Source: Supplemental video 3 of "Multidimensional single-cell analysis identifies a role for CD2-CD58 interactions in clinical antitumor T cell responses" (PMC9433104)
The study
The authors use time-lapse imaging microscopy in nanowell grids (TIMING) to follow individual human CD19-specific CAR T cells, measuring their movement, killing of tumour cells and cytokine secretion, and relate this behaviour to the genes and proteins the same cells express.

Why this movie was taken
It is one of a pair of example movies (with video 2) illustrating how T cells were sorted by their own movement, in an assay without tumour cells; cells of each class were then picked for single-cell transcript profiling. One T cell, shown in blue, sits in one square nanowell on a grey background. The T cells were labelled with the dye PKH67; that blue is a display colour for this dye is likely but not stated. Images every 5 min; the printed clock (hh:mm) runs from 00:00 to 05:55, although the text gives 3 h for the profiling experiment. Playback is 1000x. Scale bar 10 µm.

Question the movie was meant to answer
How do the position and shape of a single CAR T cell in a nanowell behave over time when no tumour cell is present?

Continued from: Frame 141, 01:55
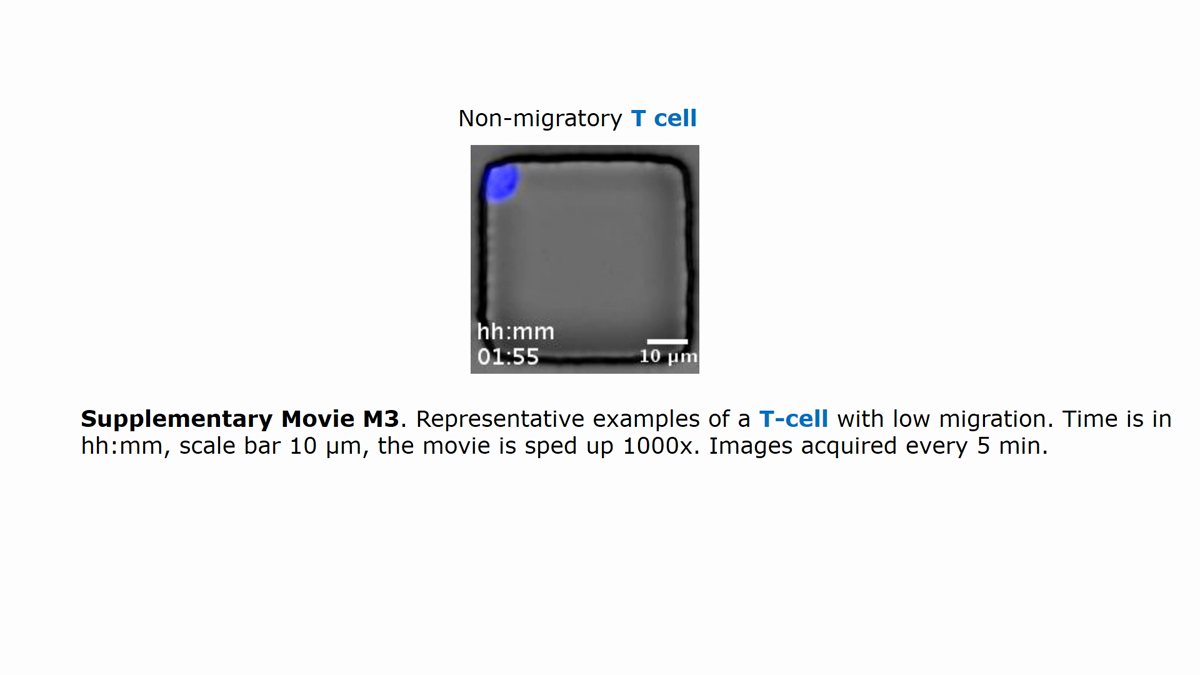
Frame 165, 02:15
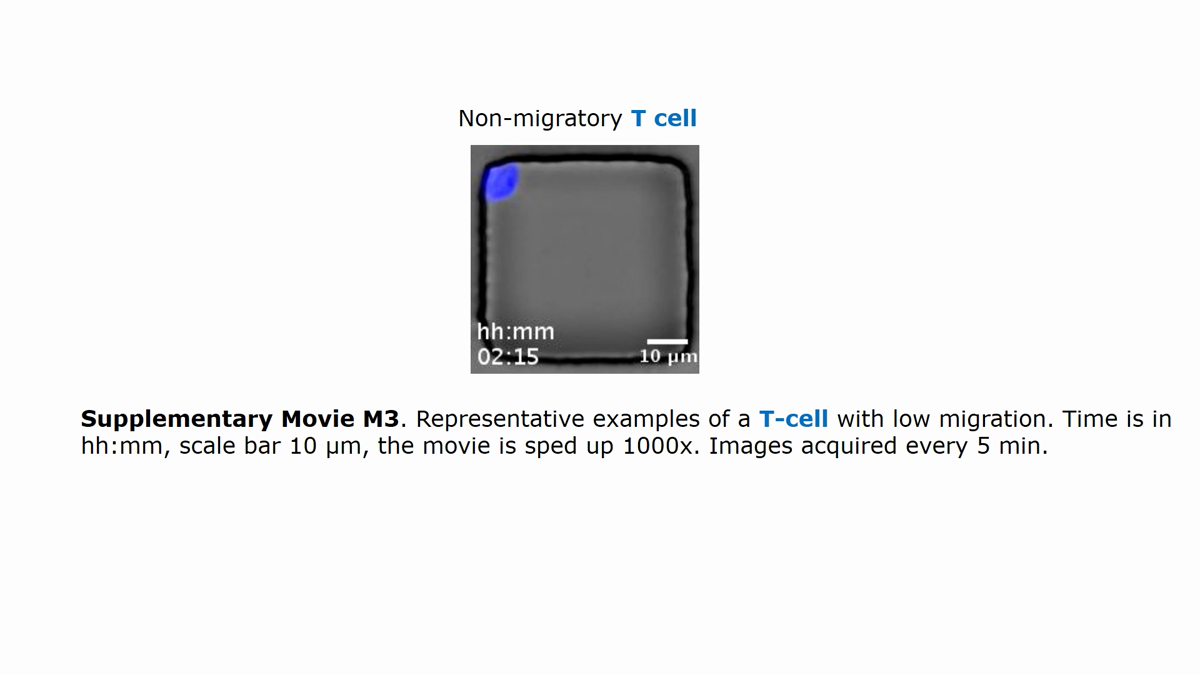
The CAR T cell wavers between rounder and lopsided forms without leaving the corner. From the rounder shape of 01:55 it becomes more elongated and slanted by 02:05, rounds up again at 02:10, and has a slanted, more angular outline once more at 02:15. The edges move by only about 0.2 to 0.4 µm, and the farthest reach over the floor hardly changes.

The same forms keep returning within 5 to 10 min, which suggests that the cell fluctuates around a preferred shape in this corner, probably set by cortical tension and wall contact, though a small roll could also reproduce it. Repeated return to one orientation could reflect weak, lasting polarity, but no leading edge forms and the cell does not travel. A darker patch near the free side, visible in transmitted light at about the same place through this interval, may be a granule or a thicker region; this movie cannot identify an organelle there.

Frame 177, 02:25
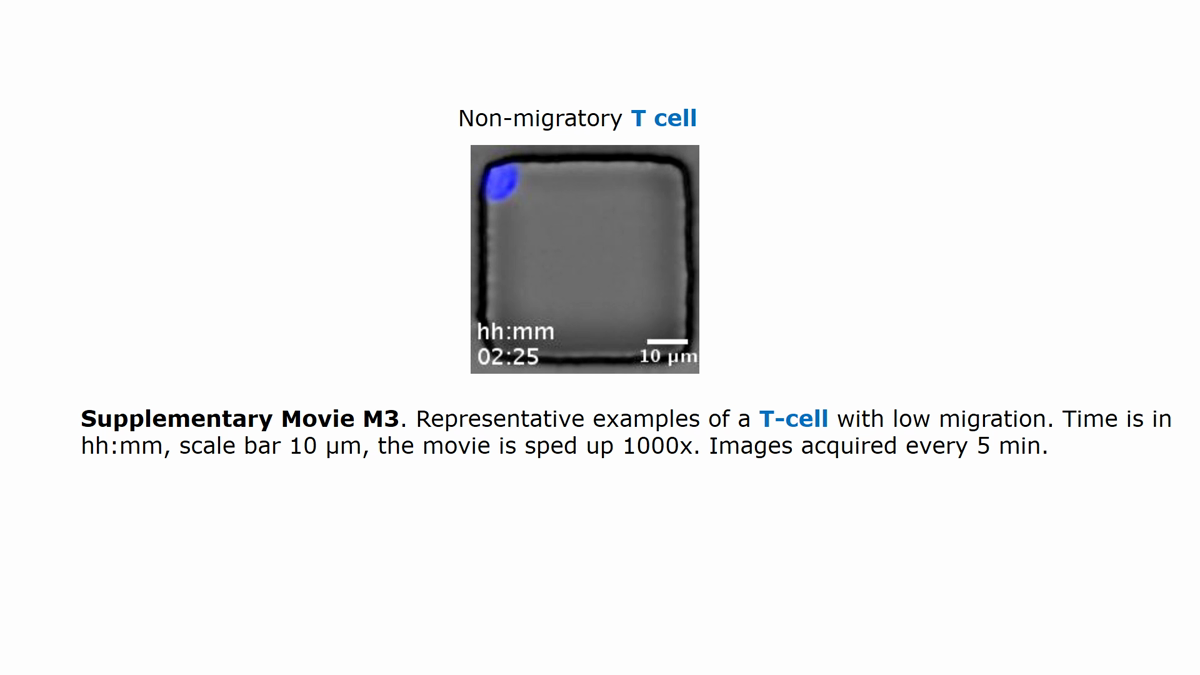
The CAR T cell holds its corner and softens its outline only slightly. The corner-like bend in its free side at 02:15 is smoothed into a more continuous arc by 02:25, with edge shifts of about 0.2 µm or less, smaller than most earlier back-and-forth changes. The cell stays fuller next to the end wall and its lower end keeps its place on the side wall, so it has probably eased within its lopsided form rather than left it. Slightly more even cortical tension could do this, as could a small tilt or focus change.

The compact darker patch seen in transmitted light is more diffuse but still lies along the free side, at about the same place. It is therefore probably a granule or thicker region whose contrast changes with focus; the label does not report it. With no leading edge on the open floor, low motility continues.

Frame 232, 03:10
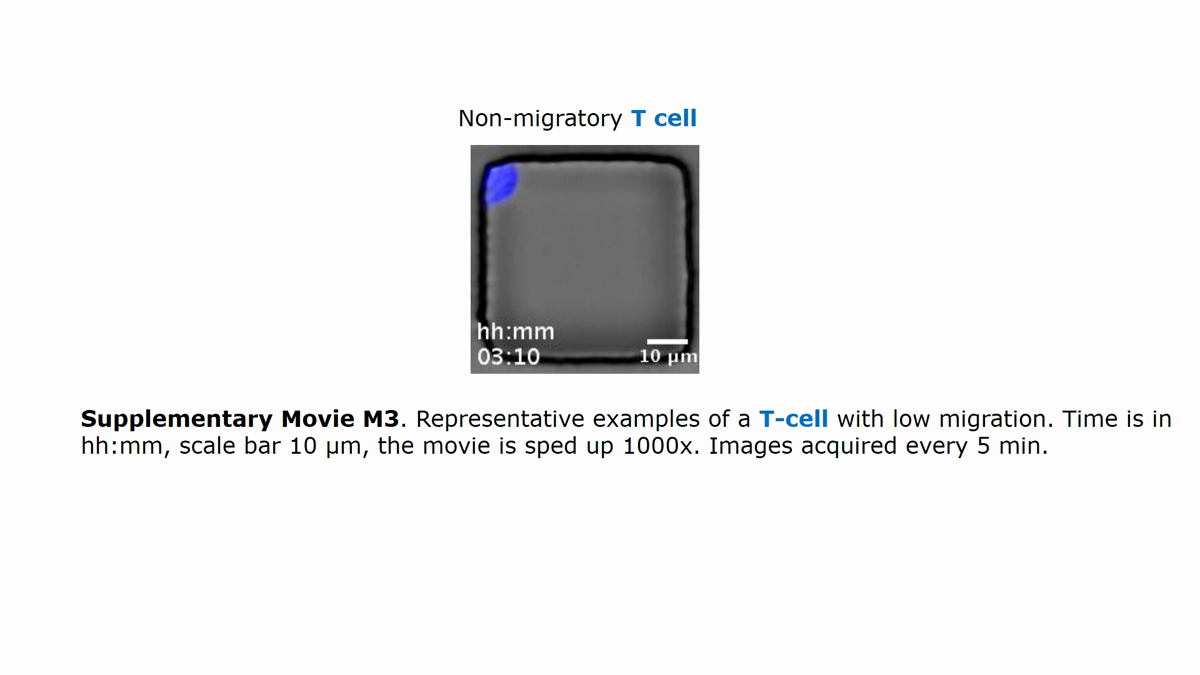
The CAR T cell still does not leave its corner, but it lets its lower end slip back along the side wall in a quick stretch. Through 03:00 the outline alternates between rounder and more tapered, with the lower end held in place. Then, in just two 5-min steps from 03:00 to 03:10, the lower tip reaches about 1.4 µm farther along that wall, while the free side reaches no farther over the floor and the end-wall edge draws back slightly, giving a slanted lower flank and a pointed end. Unlike the lopsided form at 01:50, when this end had drawn back, the taper now comes with elongation along the wall.

Cortical tension around the tip has probably eased, letting cytoplasm fill the angle against the wall, perhaps with weak actin-driven spreading; a small roll could look similar. The end-wall contact persists, so this is stretching in place rather than crawling. The cell has now stayed put beyond the 3 h used for profiling, which makes a short pause an unlikely explanation, although retention by the corner remains possible. The labelled outline stays intact, without blebbing.

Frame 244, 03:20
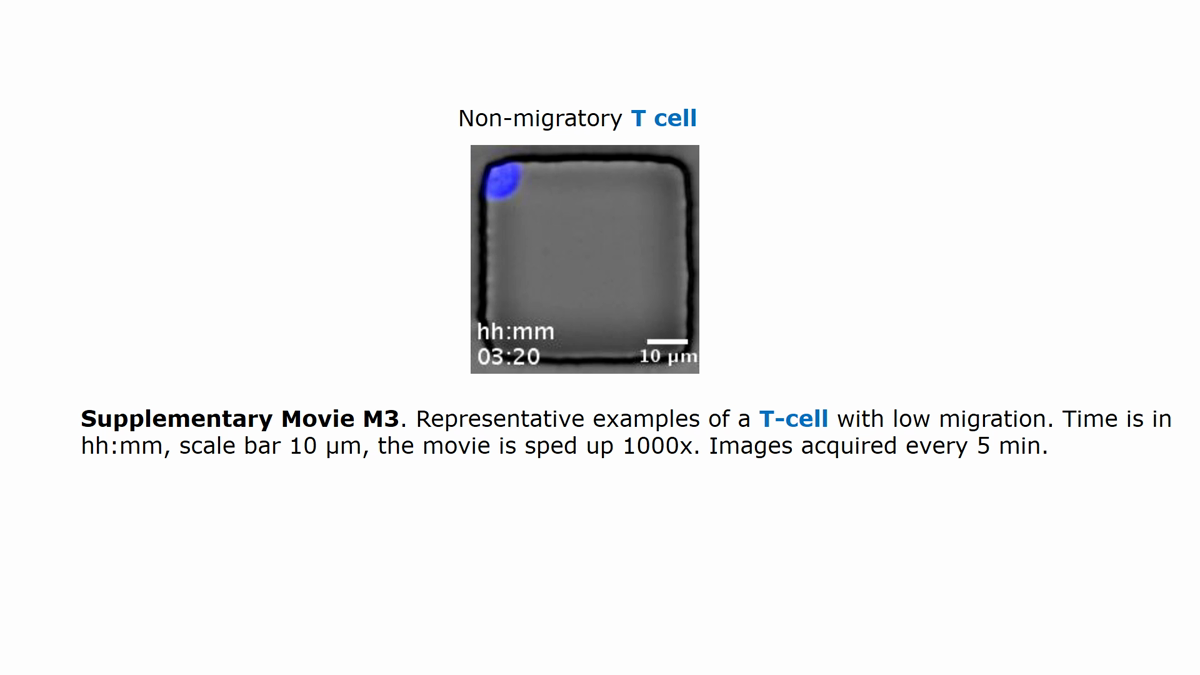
The CAR T cell takes back the lower tip it had let out by 03:10 and spreads along the end wall instead, so it shifts its mass around the corner without leaving it. The tip shortens by about 1.6 µm, one third of it by 03:15. Between 03:15 and 03:20 the rest of the tip withdraws while the edge along the end wall advances by about 1.2 µm, and the pointed taper becomes a compact, rounded quarter-disc. The cell's centre moves by about 0.9 µm in that single step, its largest jump so far.

Cortical actomyosin contraction at the tip may have pushed cytoplasm toward the end wall. Most of the retraction and all of the spreading fall in the same 5-min step, so their order does not show which drove which, and a roll could also exchange one extent for the other. The elongation at 03:10 was transient, not the start of crawling along the side wall. As at 01:50, loss at one end is matched by gain at the other, but this time the lower flank stays full. The streaks seen inside the cell in transmitted light fade as it rounds, probably through changed thickness or focus.

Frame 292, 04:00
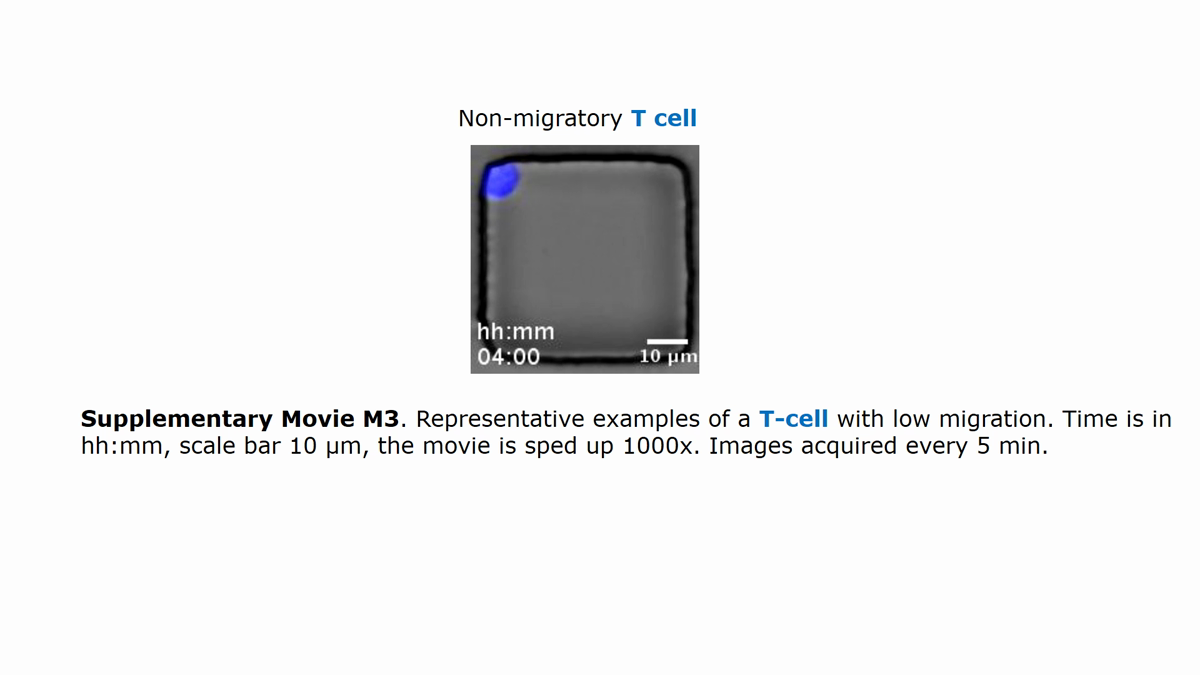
The CAR T cell gives back the spread it had made along the end wall and settles into a rounder form, still lodged in its corner. Most of this happens at once: by 03:25 the end-wall edge has already drawn back about 0.7 µm while the lower flank and lower end fill out slightly. From 03:25 to 04:00 that edge only wavers, by about half a micrometre, and ends almost 1 µm short of its reach at 03:20. The lower end stays near its place on the side wall, so the free side ends as a more even bulge.

The quick first step, with loss along the end wall and gain on the flank, fits cytoplasm returning as cortical tension evens out, or a small roll back. Afterwards the projected area falls by about 5%, a small decline that could mean the cell has gained height or that focus changed; this view cannot tell.

The spreading at 03:20 thus did not become a leading edge. At 4 h the outline remains intact and unblebbed, and position is still far steadier than shape.

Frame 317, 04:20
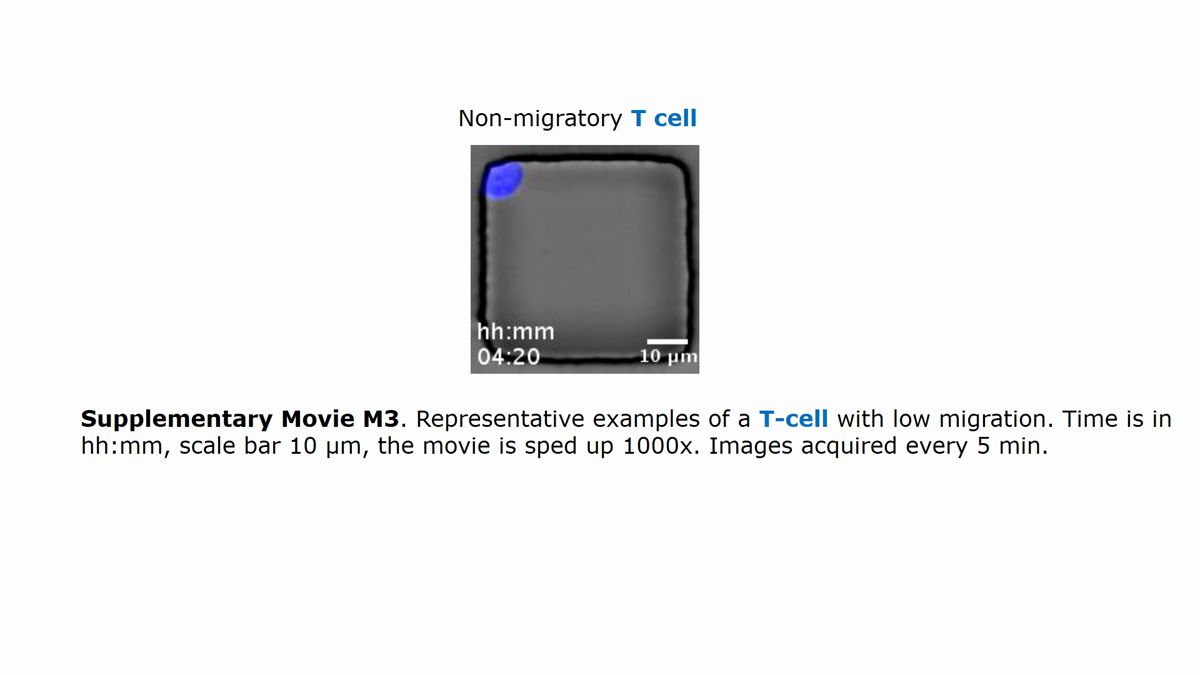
The CAR T cell spreads back along the end wall and returns to its lopsided form, still without leaving the corner. Its free edge there advances by roughly 1 µm, mostly by 04:10, and gains a little more by 04:20. The lower end stays put on the side wall, so the even bulge of 04:00 becomes a slanted oval, fullest near the end wall.

The rounding at 04:00 was therefore another reversible state. The cell shows no clear compensating loss at its other end, and its projected area is about 7% larger by 04:20; it may have flattened slightly, trading height for spread area, perhaps through lower cortical tension or weak actin-driven spreading. Most of that area gain appears only in the last image, so a tilt or focus change could look similar.

Repeated spreading along the same wall might reflect weak polarity or simply easy contact there, but it still produces no travel. The labelled outline remains intact and unblebbed.

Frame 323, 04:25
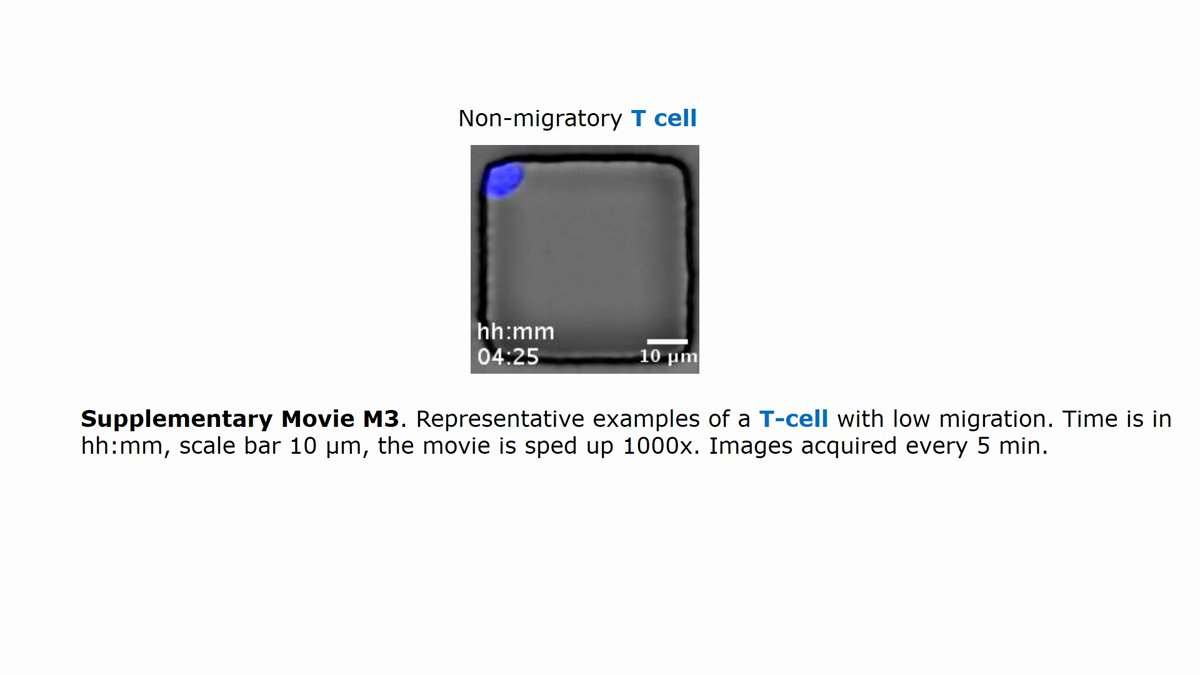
The CAR T cell keeps the lopsided form it had regained by 04:20, perhaps sharpening it slightly, and does not travel. The lower flank of its free side draws in by about 0.5 µm or less, making that face straighter and more slanted. The reach along the end wall grows by even less, and the lower end draws up the side wall by a similarly small amount. Slightly higher cortical tension along the flank could do this, but so could a small tilt, and the shift is within the earlier back-and-forth range.

The spreading along the end wall has therefore largely stopped rather than grown into a leading edge, which again favours a preferred shape in this corner over developing polarity. The dark spots visible inside the cell in transmitted light have rearranged within 5 min, so they probably reflect thickness, focus or moving granules. The outline remains intact.

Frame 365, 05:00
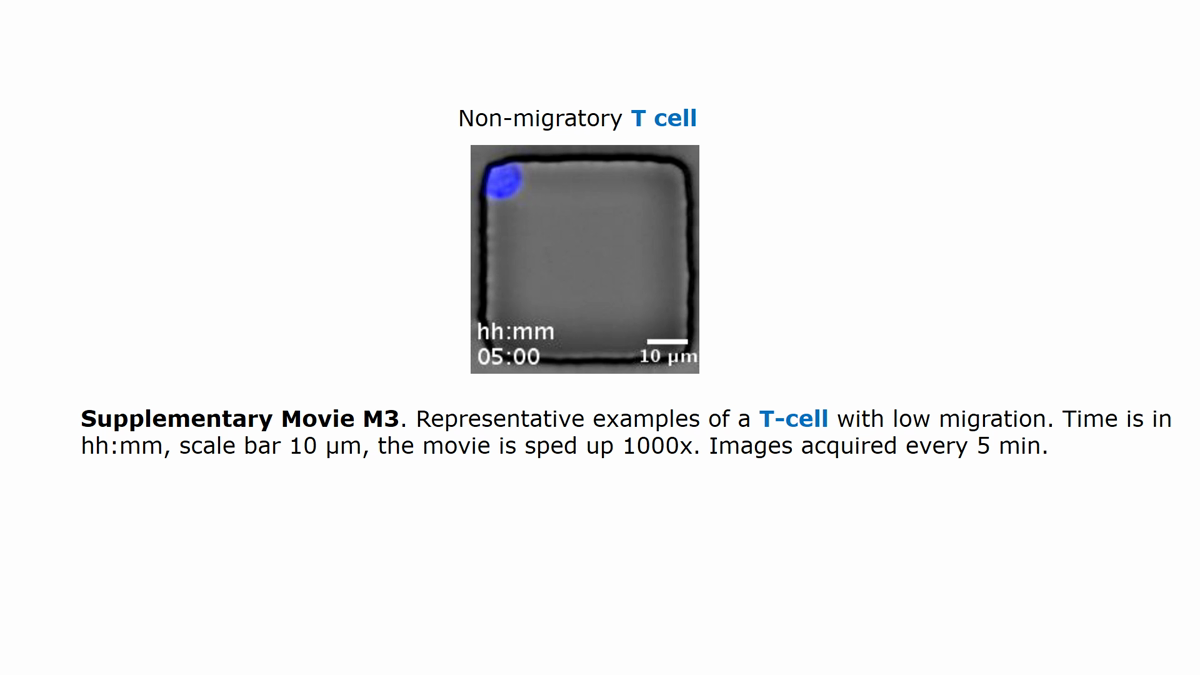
The CAR T cell eases out of its lopsided form into a rounder one and still keeps its corner. The slanted lower flank has filled out by somewhat under 1 µm by 05:00, while the edge along the end wall has drawn back by about 0.5 µm and the lower end has kept its place on the side wall. The change is not steady: the cell is already rounder at 04:35, leans back toward the slanted shape by 04:50, then rounds again.

Cortical tension has probably evened out, letting cytoplasm return to the flank as at 01:55, though a small roll could look the same. Switching between the two forms within 10 to 15 min fits a soft cell fluctuating around a wall-supported shape, and shows that the sharpening at 04:25 did not lead to lasting polarity. Faint curved streaks seen in transmitted light probably reflect thickness or internal structure. After 5 h the outline is intact, with no leading edge on the open floor.

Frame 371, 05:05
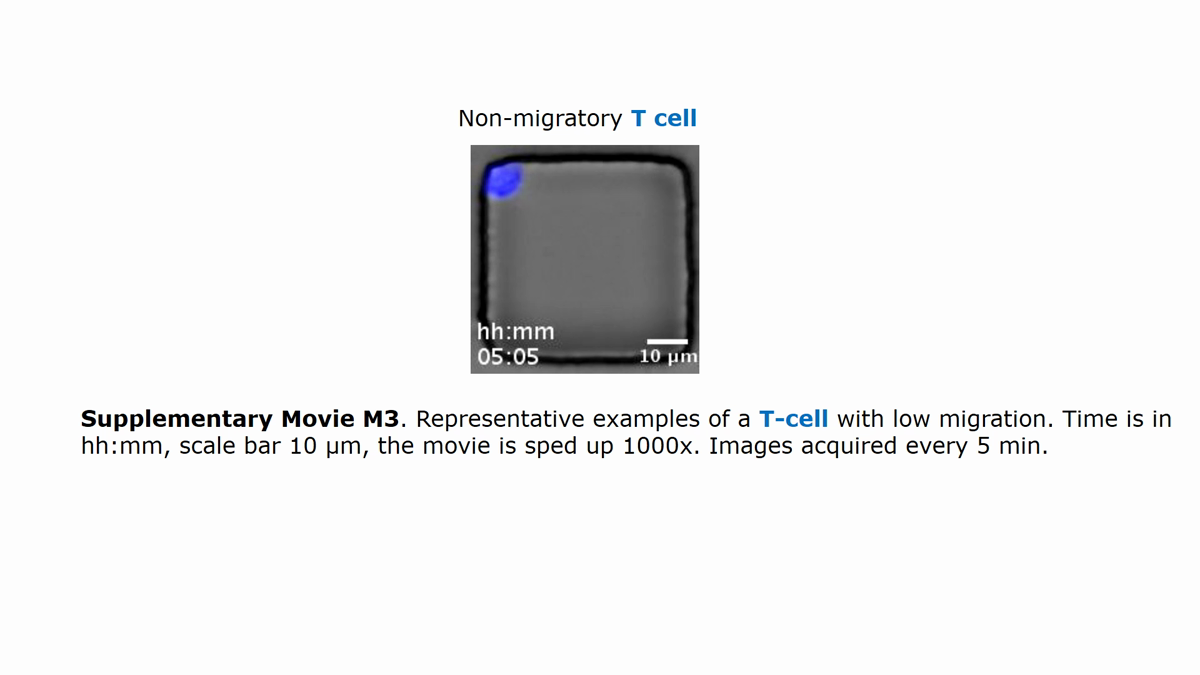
The CAR T cell tips back toward its lopsided form within 5 min and stays in its corner. Its lower flank flattens into a more slanted face and its lower end draws up the side wall, each by about 0.4 µm, while the reach along the end wall hardly changes. The rounding at 05:00 was therefore brief, like the one at 04:35.

A small rise in cortical tension along the flank and lower end could produce this, but at this size a slight tilt or focus change would look the same. The streaks seen in transmitted light have given way to a patchier pattern, which favours changing thickness or focus over stable structures. The outline is intact and no leading edge extends over the floor, so the cell's position remains almost fixed.

